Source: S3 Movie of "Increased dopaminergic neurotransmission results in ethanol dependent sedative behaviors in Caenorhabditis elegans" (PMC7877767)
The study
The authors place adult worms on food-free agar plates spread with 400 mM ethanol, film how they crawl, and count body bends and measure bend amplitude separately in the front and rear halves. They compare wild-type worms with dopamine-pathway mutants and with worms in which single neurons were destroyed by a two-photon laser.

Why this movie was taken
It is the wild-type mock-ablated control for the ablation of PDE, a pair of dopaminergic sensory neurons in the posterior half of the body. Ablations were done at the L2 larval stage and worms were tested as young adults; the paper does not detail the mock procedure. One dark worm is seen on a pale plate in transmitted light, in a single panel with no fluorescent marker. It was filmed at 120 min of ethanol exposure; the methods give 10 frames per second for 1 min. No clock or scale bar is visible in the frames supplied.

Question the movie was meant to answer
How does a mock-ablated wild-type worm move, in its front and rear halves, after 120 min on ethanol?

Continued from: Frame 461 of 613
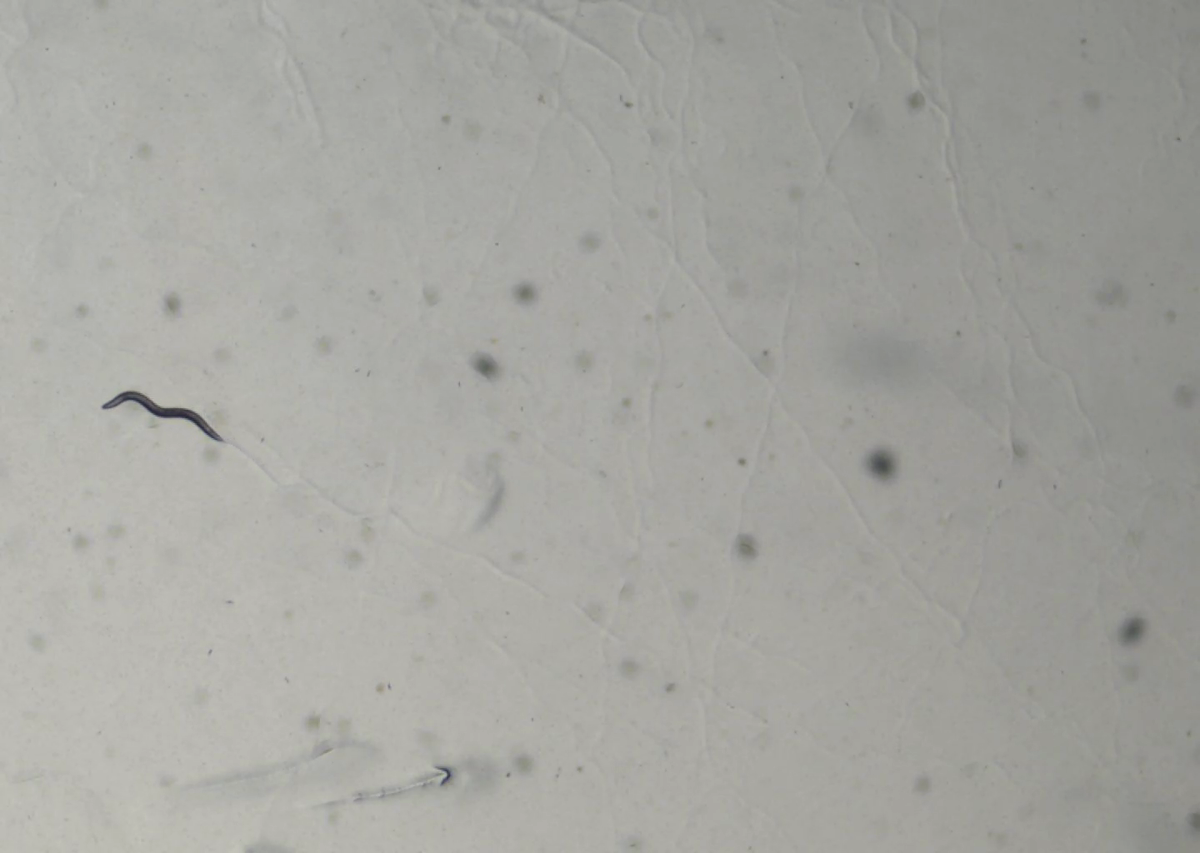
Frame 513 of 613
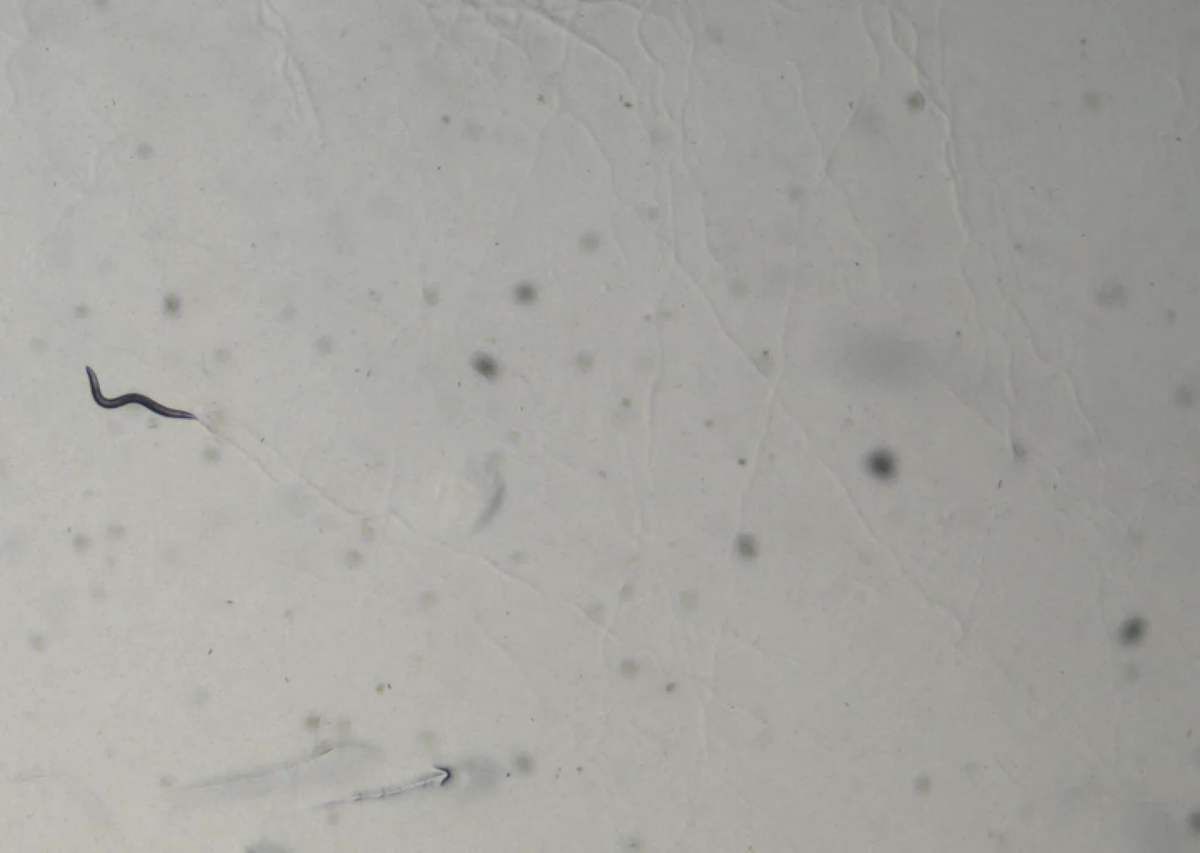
The worm's head is now making one long, deep bend instead of several quick swings, while shallower bends travel through the trunk. The head straightens within about 0.3 s, crosses to the opposite side, and hooks hard by about 1.2 s; at the end, the tip is only starting to ease outward. Opposing head muscles probably switched promptly, but the second group then stayed active for longer, leaving the head almost perpendicular to the trunk. This could begin a turn if the body follows.

The former anterior crest stays put on the agar and now lies at midbody, still clear. The trough behind it has reached the rear but flattened, and the old rear crest has largely run off at the tail. Relay therefore continues, but this bend weakened on the way, so front and rear amplitudes differ markedly. The worm gains about a quarter of its length in 1.7 s, slightly slower than before, without reversing. Since head hooks have differed so much, part of this contrast may reflect the steering bend rather than weak posterior muscle.

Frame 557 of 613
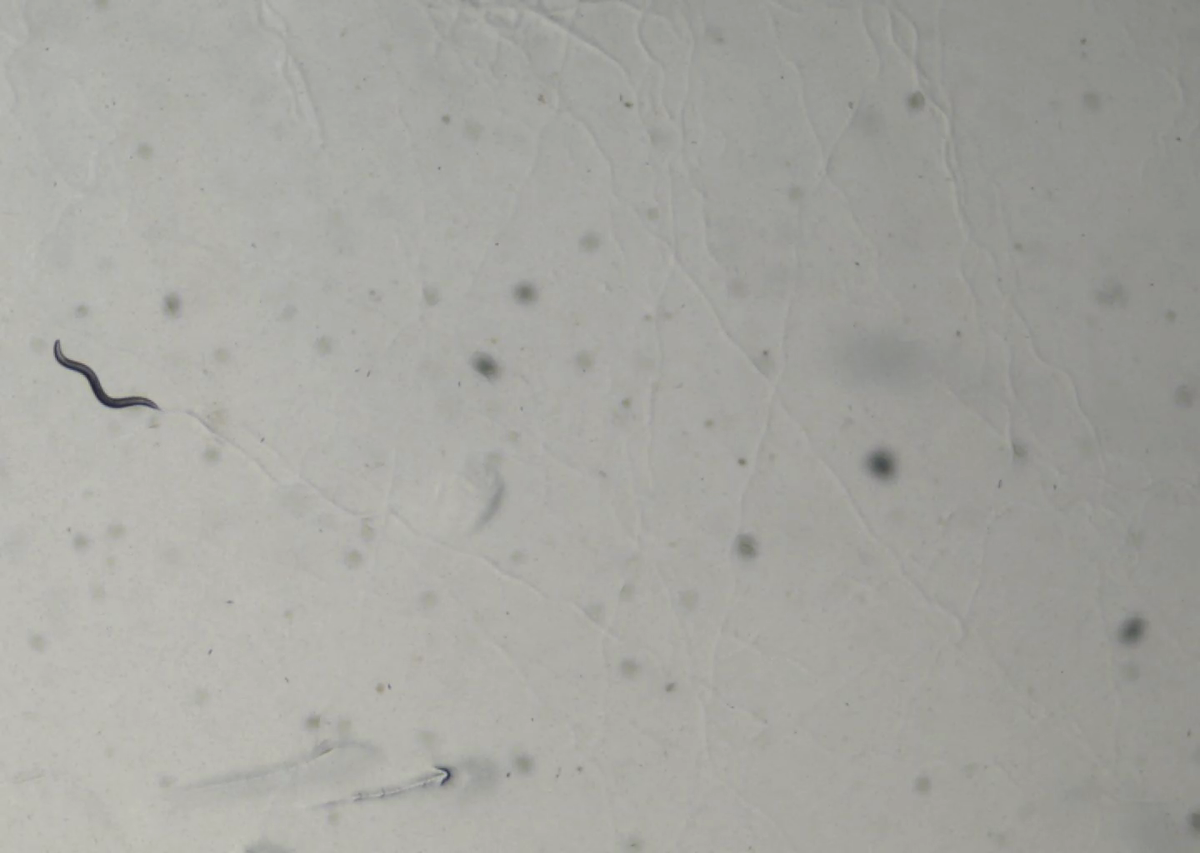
The worm has carried its deep head bend into the rear half, so the strong front-rear contrast last time was partly a matter of where that bend lay. The bend keeps its place on the agar while the body slides forward through it. It opens somewhat but remains one of the clearest curves on the body, and the old midbody crest has moved close to the tail tip. This supports the idea that posterior amplitude depends largely on what the front hands back, since rear muscle holds a strong bend when it receives one.

The deep hook did not become a full turn. The head swings to the opposite side by about 0.7 s, then hooks back by 1.5 s, probably as opposing head muscles alternate, leaving the front heading only modestly toward the first hook. The worm gains about 0.3 body lengths without reversing, its fastest pace so far. Good relay and quick crawling again coincide, though the movie cannot show which causes which.

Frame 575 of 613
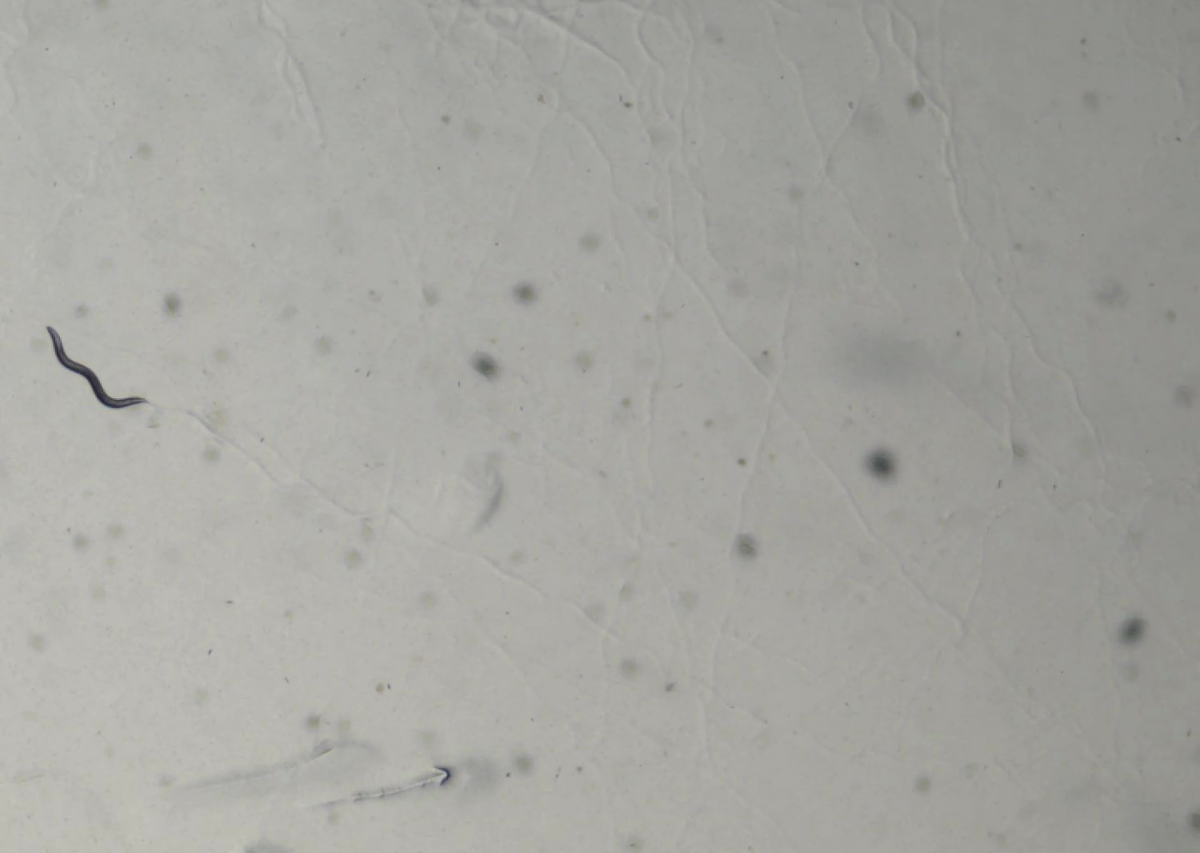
The worm has ended its latest head hook and begun the next half-cycle. Over 0.6 s the head unbends, comes roughly into line with the front of the body by about 0.4 s, then tilts slightly toward the opposite side, probably as excitation passes from one set of opposing head muscles to the other. No new deep head bend has formed yet.

Behind it, the wave continues unbroken. The bend left by the hook stays in place on the agar just behind the head, and the deep bend in the rear half also holds its position as the body slides through it. That bend is still the clearest on the body although it now lies nearer the tail, so posterior muscle is sustaining curvature as well as receiving it.

The worm gains about a tenth of its length without reversing, close to its recent pace. Over this short interval ethanol's effect shows no clear change.

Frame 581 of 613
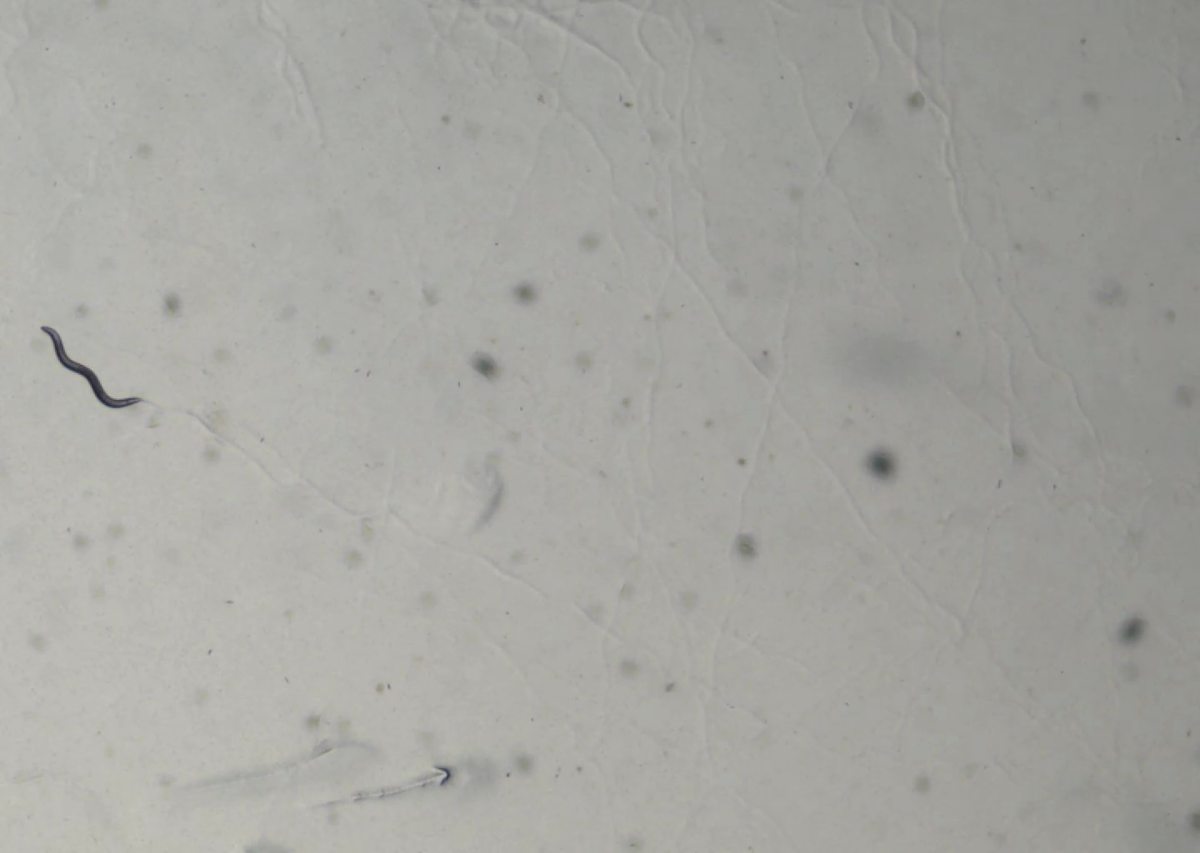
The worm is now committing to the next head bend: the slight tilt seen last time grows within 0.2 s into a small but definite hook at the tip, on the side opposite its last head hook. The head muscles on that side are probably contracting more strongly as their opponents relax. The bend is confined to the very front so far, and the interval is too short to show whether it will deepen or be passed back.

Behind the head, the body keeps its shape and slides along its own track. The bend just behind the head and the deep one near the tail both hold their places on the agar, so posterior muscle still sustains curvature as the tail is drawn toward it. The tail advances about 3 to 4% of a body length without reversing, matching the recent pace. Ethanol's effect shows no visible change over this interval.

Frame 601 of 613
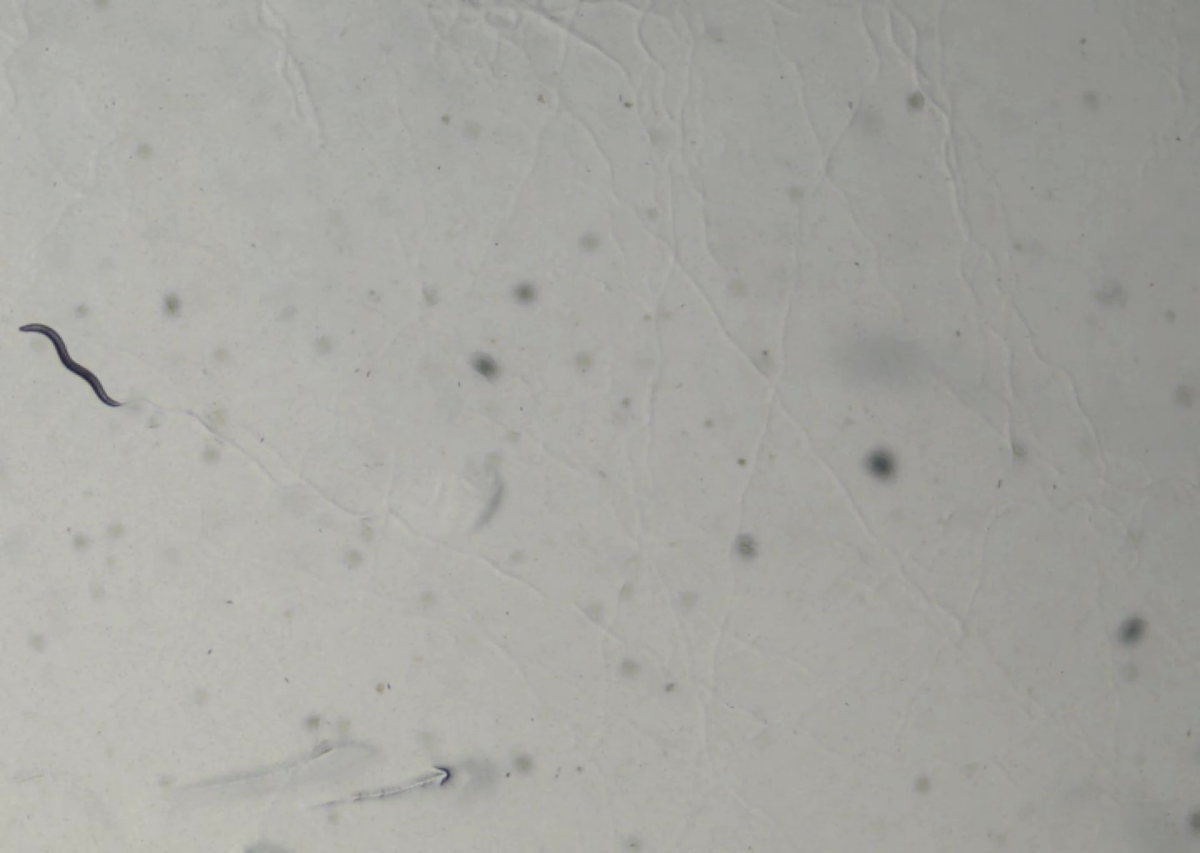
The worm has deepened its new head bend, settling what the last note left open, but not in one movement. The tip keeps its hook for about 0.1 s, then lifts back and briefly points slightly the other way, while the base of the bend behind it keeps its curve. After roughly 0.4 s of this the tip swings over again, and in the last 0.1 s or so the whole front forms a rounded crest. Opposing muscles at the tip probably took a brief turn while the neck muscles on the first side kept contracting, though muscle activity itself is not visible; small nose movements of this kind can ride on the larger head swing.

Meanwhile the deep rear bend has stayed put on the agar until the tail slid almost out of it, leaving the rear half shallower than the front. The two bends ahead of it also hold their places, passing toward midbody and rear, but both are shallower, so the posterior is again inheriting what the front made earlier.

The tail advances about 15% of a body length in 0.7 s without reversing, at or slightly above the recent pace, so ethanol's effect shows no clear worsening.

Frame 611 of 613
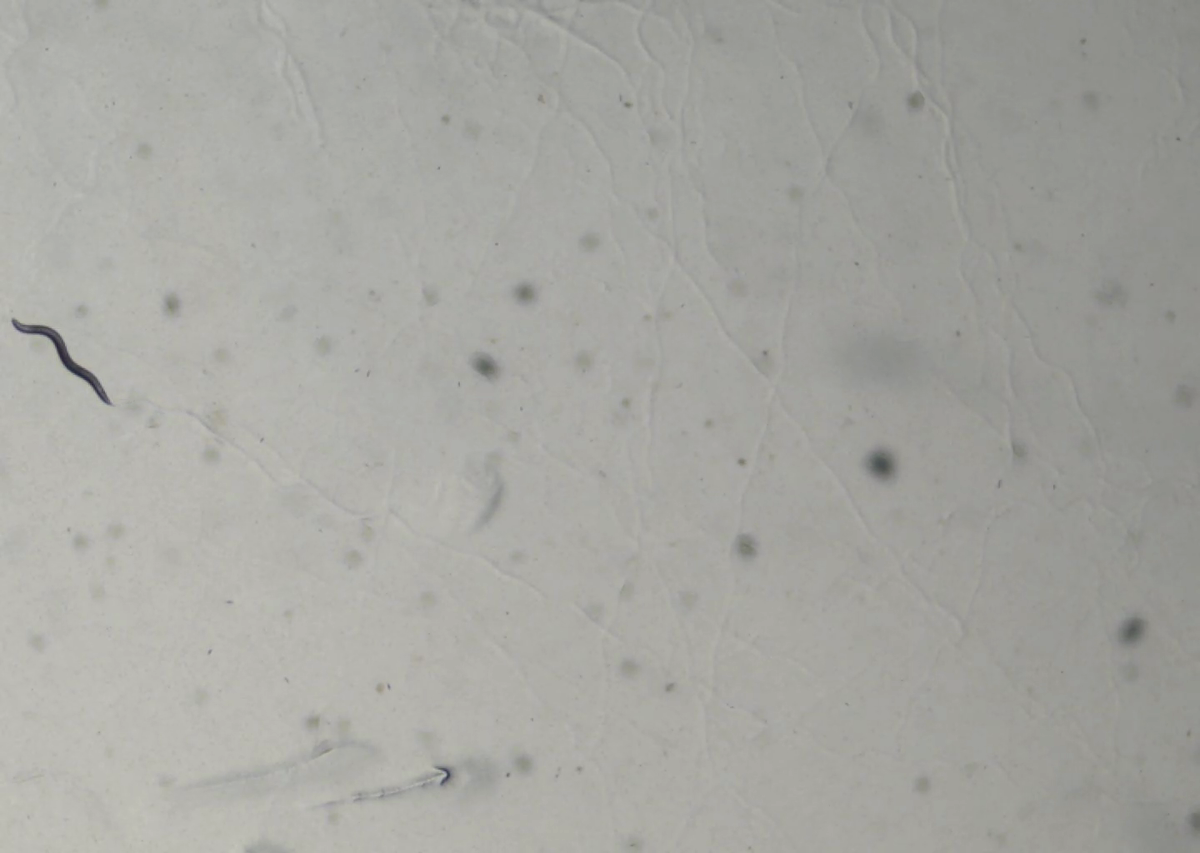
The worm has switched its head to the opposite side again, and the bend it just made is passing into the anterior body. For about 0.1 s the head keeps its curve. The tip then flattens, and by 0.3 s it hooks the other way, probably as excitation moves to the opposing head muscles. The rounded crest stays put on the agar and now sits in the anterior third as the strongest bend behind the head.

At the rear, the tail has slid out of the deep old bend and straightened. Only shallower bends follow it, so the front is again more curved than the rear, consistent with each bend's history as well as its phase. The tail advances about 6 to 7% of a body length, keeping the recent pace.

Across the clip, this mock-ablated worm crawled forward with waves reaching both halves, but rear amplitude varied from bend to bend. What PDE contributes requires comparison with ablated worms.

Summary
Crawling in *C. elegans* begins with alternating contraction of opposing head muscles. Ventral-cord motor neurons then pass each bend backward, partly by sensing curvature just ahead, and the body pushes against the agar. After 120 min on ethanol, this worm still ran the whole sequence. It crawled forward about 2.9 body lengths along its path with no reversal, leaving a groove behind its tail, and its head completed about nine cycles.

The file shows every image three times, so at the stated 10 images per second it covers about 20 s, not a minute. On that clock the head cycles at about 0.44 per second, close to the 0.47 typical of untreated forward crawling [PMC7986531], and the worm averages 0.14 body lengths per second. If the images were instead spread over a full minute, both rates would be three times lower.

Relay varied between bends. Head bends faded in the trunk from about 2 to 4 s and again from about 9 to 13 s, both times while the body was sliding slowly, at times almost stalled. Bends made at about 4 and 6 s reached midbody and rear clearly curved. From about 13 s speed and curvature recovered together, speed rising from about 0.12 body lengths per second on average to 0.18. A deep head hook at 17 s lay in the rear half by 18.5 s. At the end the tail had straightened and the front was again more curved. The worm's relay varied, with no progressive worsening.

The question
After 120 min on ethanol, this mock-ablated worm moves by continuous forward crawling, with bends in both halves. The front usually shows the sharper, more changeable bends: averaged over the clip, rear curvature is about two-thirds of front curvature, and the front is more curved about four-fifths of the time. The rear ranges from almost straight (frame 335) to clearly curved (257, 557, 575), largely according to which bend has reached it.

The movie answers the question partly, since it is one worm with no earlier-exposure view. In the study's companion movies, a PDE-ablated worm and another wild-type worm on ethanol have similar rear-to-front ratios, a little above 0.7. A wild-type worm given dopamine without ethanol cycles at nearly the same rate but bends both halves equally and travels about 4.2 body lengths in the same time. So this worm's rhythm looks normal while its progress per cycle is smaller. With one worm each, and dopamine added in the last, that cannot isolate ethanol's effect or PDE's, and nothing here confirms that PDE is intact.

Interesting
1. Rear amplitude seems largely inherited, but not from head depth alone. Two of the deepest head bends stayed clear into the rear (257, 575), while an equally deep one at about 3 s faded before midbody because the body hardly moved while it was held. Moderately sure. Track each bend's curvature from head to tail in many worms, with calcium imaging of motor neurons and muscle.

2. Across 15 head bends, those that kept more of their angle to midbody were generally those made while the worm slid faster. Either stronger waves give more thrust, or faster sliding keeps opposite bends from crowding and cancelling. The association is fairly sure within this worm, but its cause is unknown. Compare bend persistence across agar stiffness, and at matched speeds with and without ethanol.

3. PDE is well placed to set bend depth: it synapses onto the stretch-sensing neuron DVA, whose neuropeptide NLP-12 deepens bends just after food is lost, and this deepening subsides within about 30 min [PMC4148232]. After two hours off food, shallow bends here could therefore partly reflect food history rather than ethanol, which is a guess. Compare time-matched worms off food with and without ethanol, with and without PDE.

4. The worm never reversed, and the deep hook changed its heading only modestly. Worms long off food often reorient less [PMC12310198], so this may be dispersal behaviour; ethanol suppressing reversal circuits is a guess. Sure for these seconds, unsure in general. Compare reversal rates in time-matched worms with and without ethanol.

